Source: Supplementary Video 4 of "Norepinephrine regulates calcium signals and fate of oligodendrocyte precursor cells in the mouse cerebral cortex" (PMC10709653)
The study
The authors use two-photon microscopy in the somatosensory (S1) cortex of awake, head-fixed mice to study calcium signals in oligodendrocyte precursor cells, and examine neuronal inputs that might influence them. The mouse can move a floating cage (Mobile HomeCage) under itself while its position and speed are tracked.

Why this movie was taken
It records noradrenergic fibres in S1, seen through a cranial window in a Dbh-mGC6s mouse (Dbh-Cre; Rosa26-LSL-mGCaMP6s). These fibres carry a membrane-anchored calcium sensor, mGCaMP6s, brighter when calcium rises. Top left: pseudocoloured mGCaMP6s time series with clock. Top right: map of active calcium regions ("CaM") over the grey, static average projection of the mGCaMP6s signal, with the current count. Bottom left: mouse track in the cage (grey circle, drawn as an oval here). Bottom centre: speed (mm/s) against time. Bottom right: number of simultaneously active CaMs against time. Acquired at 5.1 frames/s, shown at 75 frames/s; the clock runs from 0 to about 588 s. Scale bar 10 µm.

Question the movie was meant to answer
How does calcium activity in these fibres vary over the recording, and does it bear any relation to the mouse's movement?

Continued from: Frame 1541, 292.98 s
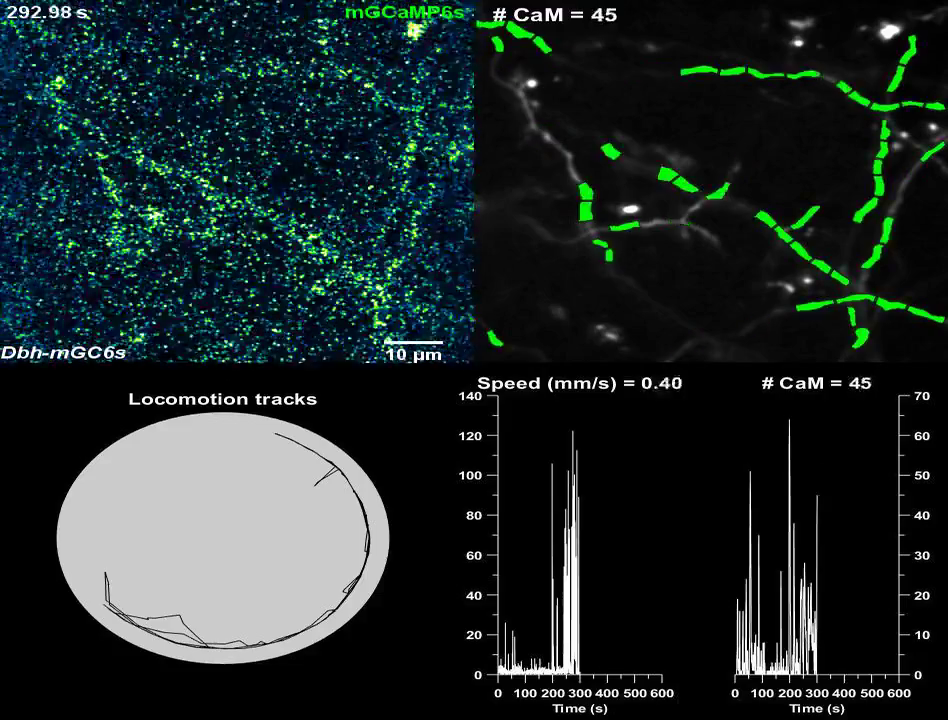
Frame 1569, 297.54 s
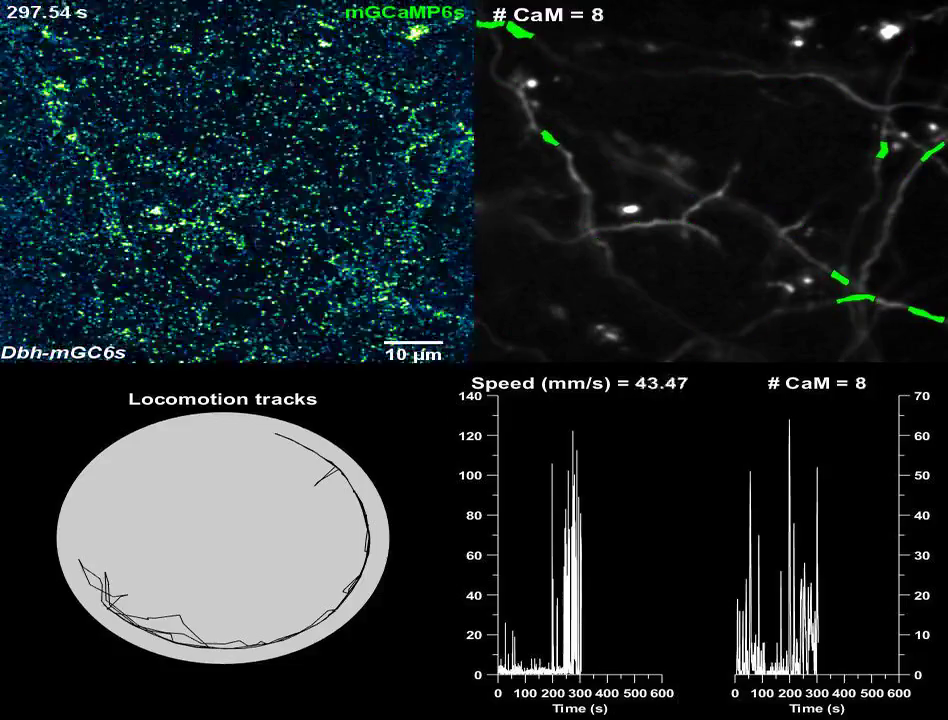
The noradrenergic axons finish their burst and are already winding down when the mouse is next recorded walking. Active regions climb briefly to about 52, then fall to 26, 19, 14 and 8. The halving comes while the mouse is nearly still; steps of 81.03 and later 43.47 mm/s, which extend the track along the wall, fall within the slower tail. The whole burst thus begins about 3 s before the recorded walking. Locus coeruleus drive may rise with arousal before the mouse sets off and fade once it walks.

The long upper branch and most right-hand segments fade first, while the upper left and lower-right fibres persist, as they did near 253 s, which suggests stronger recruitment or slower clearance there.

The blurred process loses its activity by 294.12 s as the nearby compact spot sharpens, and left-fibre signal later re-emerges mostly without being counted active. A brief focal shift therefore distorted the pattern at 292.98 s, so the left fibre may not truly have been spared. That shift also came about 2 s before any recorded step, so the brain, like the calcium, moved early; the cage record may be running late relative to the images.

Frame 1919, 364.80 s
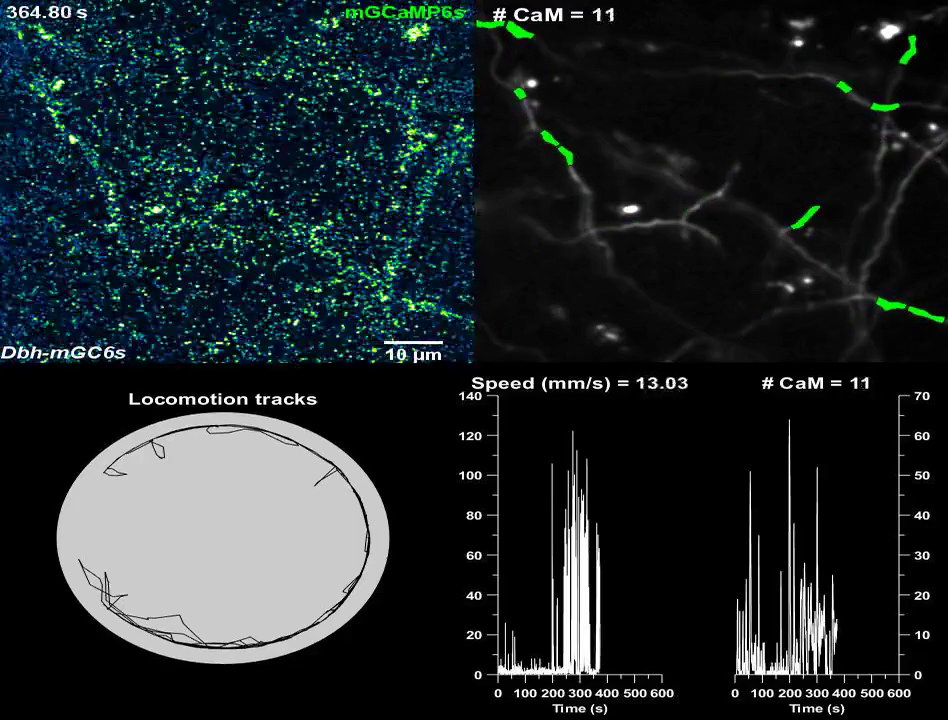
The noradrenergic axons broadly follow the mouse's behavioural state: they hold moderate calcium while it walks, fall silent when it stops, and reactivate just before it is recorded setting off again. With continued walking, active regions are 16 and 12 and the trace stays off zero until about 323 s. At rest (0.59 and 0.80 mm/s) both sampled counts are 0, with one small peak of about 11 near 339 s between them. A rise to 25 at 348.84 s comes with speed near 1 mm/s, about 3 s before renewed movement reaching about 76 mm/s, and is followed by 15 and 11.

Locus coeruleus neurons are probably firing at a sustained, lower rate while the animal walks, alongside occasional strong volleys. The height of this floor does not track speed.

The calcium lead has grown through the recording, from unresolvable near 192 s to about 1 s near 234 s and 3 s now. A true anticipation should stay roughly constant, so the cage record probably slips against the images.

The upper left and lower-right fibres are active at every walking moment sampled, so these segments respond most readily. The compact spot dims at 320.34 s, suggesting focal shift, but is near its usual brightness at 353.40 s with 15 regions active, so shift alone is unlikely.

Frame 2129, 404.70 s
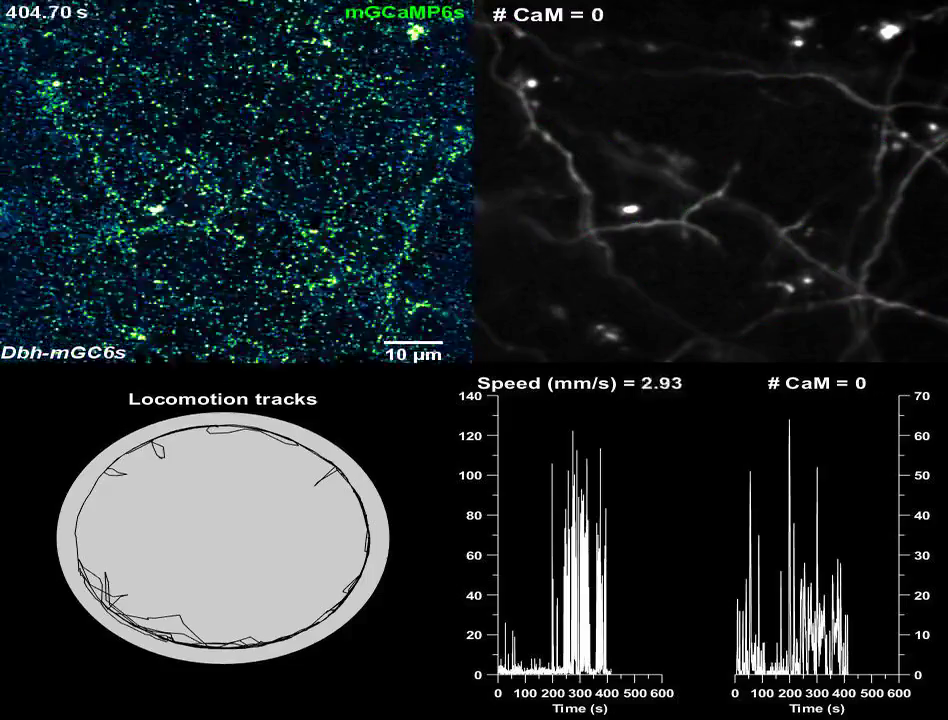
The noradrenergic axons stay engaged through the end of a walking run, then return to mostly silent rest, probably as locus coeruleus drive subsides with arousal. A step of about 113 mm/s near 367 s carries the mouse along the wall, with counts peaking near 29 and still 17 at 371.64 s. In between, at 369.36 s, the tissue jolts sideways and the compact spot leaves its place, so the momentary fall to 5 is partly motion.

The match to recorded walking is loose in time. The axons fall silent at 375 to 376 s, then fire afresh, reaching 14 at 377.34 s and about 28 by 378.5 s with the mouse still, about 3 s before steps of 58 to 65 mm/s. This is a new burst, not calcium outlasting the pause, and it again leads the recorded movement. A last step of about 83 mm/s near 386 s then coincides with 0 or 1 active regions, as a late cage record would produce.

All four counts sampled from 384.18 s are 0, but two peaks of about 15, near 396 and 403 s, appear with speed below 3 mm/s, again pointing to untracked arousal. The compact spot near the central branch is bright during the silence, so loss of focus is unlikely to explain it; faint fibre signal persists below threshold.

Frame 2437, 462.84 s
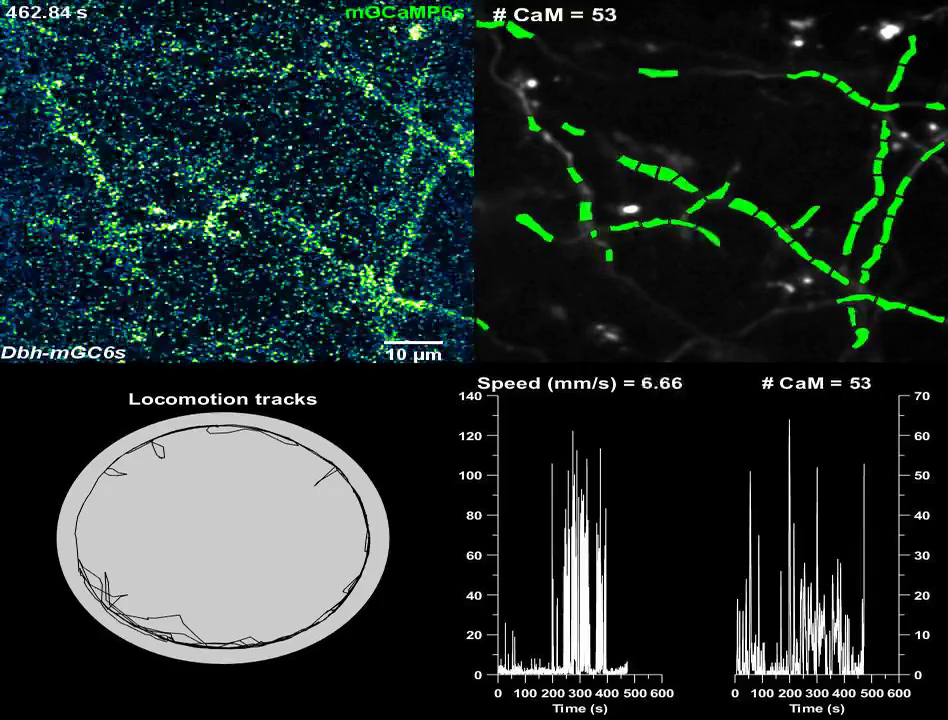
The noradrenergic axons rest for nearly a minute with only small rises, then fire a burst almost as broad as the one at movement onset near 192 s, with the mouse barely moving. Active regions reach 14 near 408 s and otherwise stay at 7 or fewer until about 456 s, then climb to about 19 near 457 s, 12 near 461 s and 53 at 462.84 s. Speed has risen only to 6.66 mm/s, with no track extension, so recorded walking is not needed for near-maximal recruitment. A locus coeruleus volley driven by untracked arousal, such as whisking or a startle, is one likely cause, though the small movement could be the first sign of walking, or the cage record could be running late.

The preceding quiet may have helped: in other work, phasic locus coeruleus responses tend to be larger when tonic firing is low, and rest would relieve adaptation and α2 autoinhibition.

mGCaMP6s brightens along the central, right, diagonal and left fibres, but few left-fibre segments are counted. The process above the central branch joins in while the nearby compact spot dims, as at 292.98 s, so a focal shift probably alters the pattern.

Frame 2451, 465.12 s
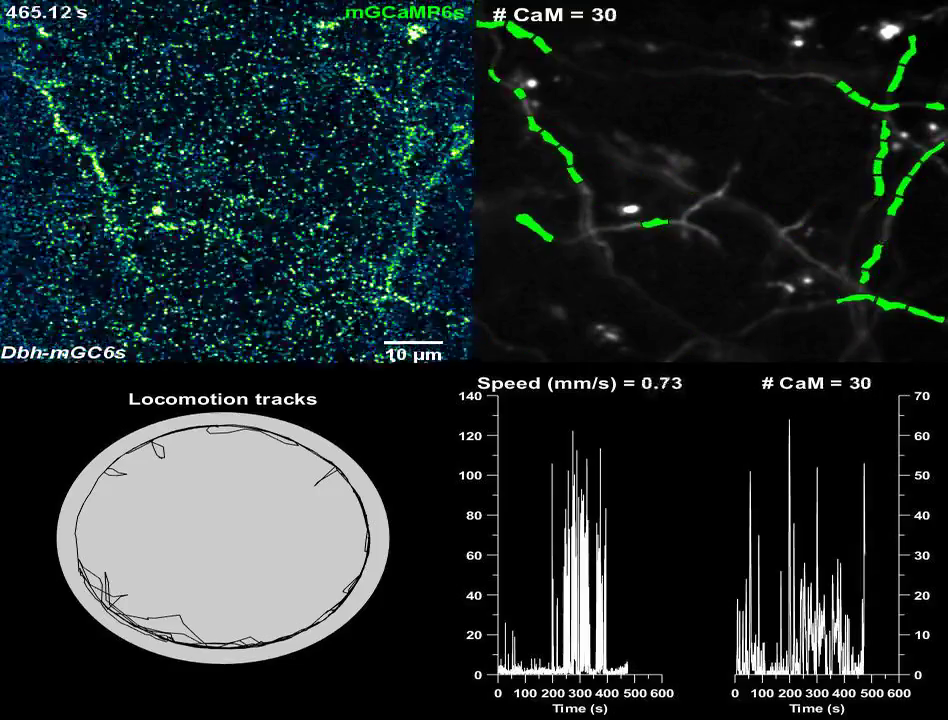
The noradrenergic axons are winding down from their burst, probably because a brief locus coeruleus volley has ended and the calcium is being cleared. Active regions fall from 53 to 48 to 30 in 2.28 s, close to the 51-42-27 decline after the early burst and the 60-47-26 decline after vigorous movement. The tail therefore seems set by clearance and sensor decay rather than by locomotion. The mouse slows to 0.73 mm/s with no track extension, so the small movement at 462.84 s has not been recorded turning into walking; untracked arousal or a late cage record remain possible.

The central branch falls silent early except for one segment, and the diagonal branch follows, while the upper left, right and lower-right fibres persist. The left fibre's upper stretch instead gains active segments, as it did near 193 s. Late recruitment could explain this, but the compact spot sharpens as the process above the central branch goes silent, so returning focus probably contributes.

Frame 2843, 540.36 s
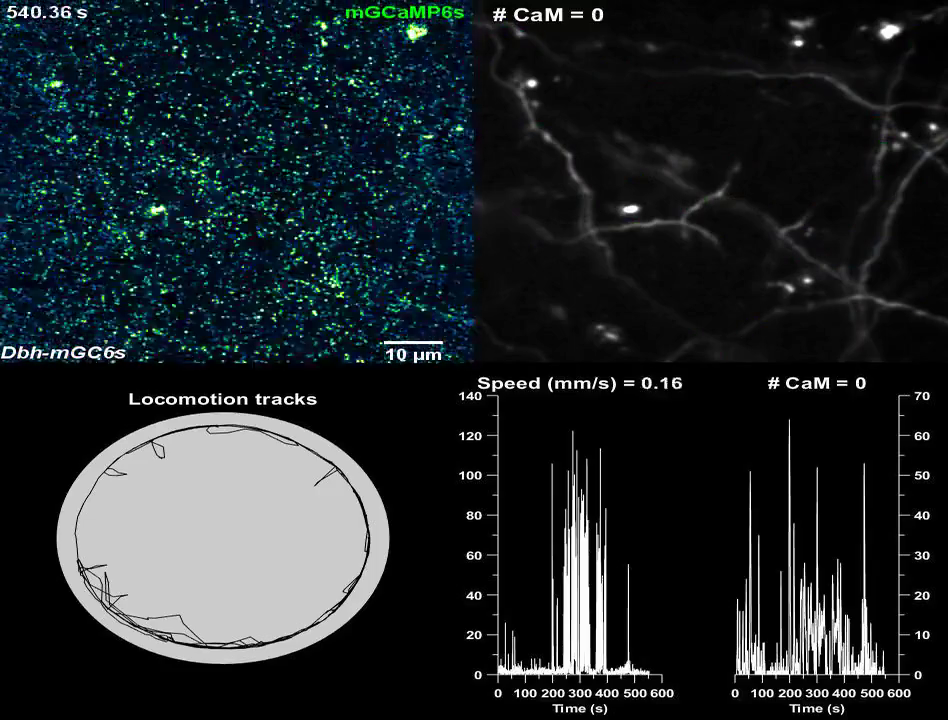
The noradrenergic axons subside from their burst, respond weakly to one isolated step, then settle through sparse activity into near-silence, probably as locus coeruleus drive falls with the animal's arousal. Active regions drop from 30 to 2 by 467.40 s, rise again to 19 as the mouse makes a step of roughly 55 mm/s near 468 s, and then make progressively smaller peaks: about 17 near 472 s, 13 near 487 s, 8 near 507 s and 6 near 531 s.

The large volley thus preceded this real step by about 5 s, so rising arousal could have driven both. The focal shift that came with the volley also preceded the recorded step, and the lead continues the growth seen since 192 s, so a slipping cage record is the more cautious reading: the volley and the step may have coincided.

The decline is graded below threshold too. At 490.20 and 502.74 s, mGCaMP6s faintly outlines the left, central and right fibres although only two segments count; by 515.28 s they have largely sunk into noise, suggesting that residual low-rate firing had waned. The compact spot stays bright, so lost focus is unlikely. Such quiet rest would probably leave little noradrenaline reaching the precursor cells.

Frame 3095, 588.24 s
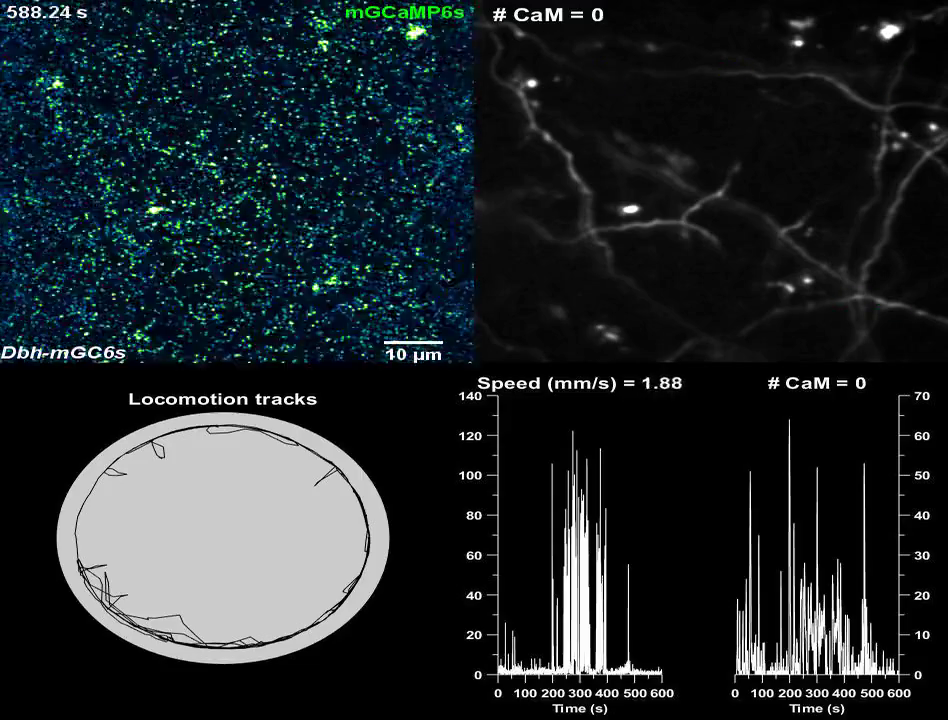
The noradrenergic axons end the recording in near-silent rest, broken by weak, brief calcium rises, probably from sparse locus coeruleus firing at low arousal. Counts are mostly 0, with brief peaks of 3 to 6; the mouse makes only small movements, up to about 7 mm/s, and the track does not grow.

At 564.30 s the four active segments are scattered over the upper, left and lower-right fibres, yet mGCaMP6s also faintly outlines the uncounted central branch. A similar faint outline returns at 580.26 s. These look like weak, shared signals crossing threshold in a few places, rather than independent local events. Residual firing therefore probably became intermittent rather than stopping.

Over the whole recording, walking goes with raised and sustained axonal calcium, but speed does not set its size, and broad bursts occur near 83 and 163 s with little movement. The fibres therefore more plausibly carry an arousal signal, coupled to locomotion, to the precursor cells, whose response this movie does not show. The exact order of calcium and movement stays open, because the calcium's lead over the cage record grows with time.

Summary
Noradrenergic axons, whose cell bodies are known to lie in the locus coeruleus, carry spikes into S1. Calcium entry at their varicosities is known to trigger noradrenaline release, and mGCaMP6s reports that calcium but not the release.

The axons fired in brief bursts that recruited many branches together, probably shared locus coeruleus volleys. Bursts peaked at 51 active regions near 52 s with a small movement, then at 35 near 83 s and 26 near 163 s with almost none. The first vigorous movement, near 192 s, came with the broadest burst, about 64, and a shorter one, near 210 s, with about 38. From about 234 to 383 s, repeated walking came with lower but recurrent activity, interrupted by rest and by a burst of about 52 near 293 s. The axons then made only small rises until a burst of 53 at 462.84 s, and subsided to sparse activity by 588 s. Several large bursts faded within a few seconds, probably at a pace set by calcium clearance and sensor decay.

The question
Axonal calcium alternates between near-silence, broad bursts and sustained moderate activity, and it does bear a relation to movement. Within a few seconds of recorded movement above 15 mm/s, about 12 regions were active on average, against 2 elsewhere, and 3 became 60 within 1.14 s at the first vigorous movement.

The relation is to state rather than speed. Broad bursts near 83 and 163 s came without recorded movement, and fast and slower walking recruited similar numbers. The exact order cannot be settled. Calcium trailed movement by about 1.5 s early on, coincided near 192 s, and led by about 3 to 5 s from 290 s onward. Some apparent mismatches, such as bursts at rest near 293, 378 and 463 s and a fast step with almost no activity near 386 s, may come from this changing offset. One mouse, without pupil or whisker tracking, cannot establish causation, and focal shift altered some counts.

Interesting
1. The calcium's lead over movement grew by about 1.5 s per 100 s. Dimming of the compact spot, a sign of tissue motion rather than calcium, came to lead the recorded steps too, so the cage and image records probably slip against each other. Confidence is moderate. In other mice noradrenergic axons do rise before walking (PMC5105162), so some lead may be real; shared timing pulses would separate the two.

2. Bursts without locomotion (35 regions near 83 s, 26 near 163 s) suggest untracked arousal. Other noradrenergic axons rise sharply with whisker twitches (PMC10238096). Confidence is moderate that they are movement-free, low for the trigger. Whisker and pupil tracking, with a calcium-independent reference marker, would test it.

3. During moderate activity (5 to 24 regions), the lower-right and upper left fibres had active segments in more than 80% of sampled moments, the central and long upper branches in about 40%. Their parent neurons may be recruited differently, or they may clear calcium more slowly. Confidence is moderate for the pattern, low for the cause. Sparse labelling, volumetric imaging and a noradrenaline sensor would separate these and show whether release is local.

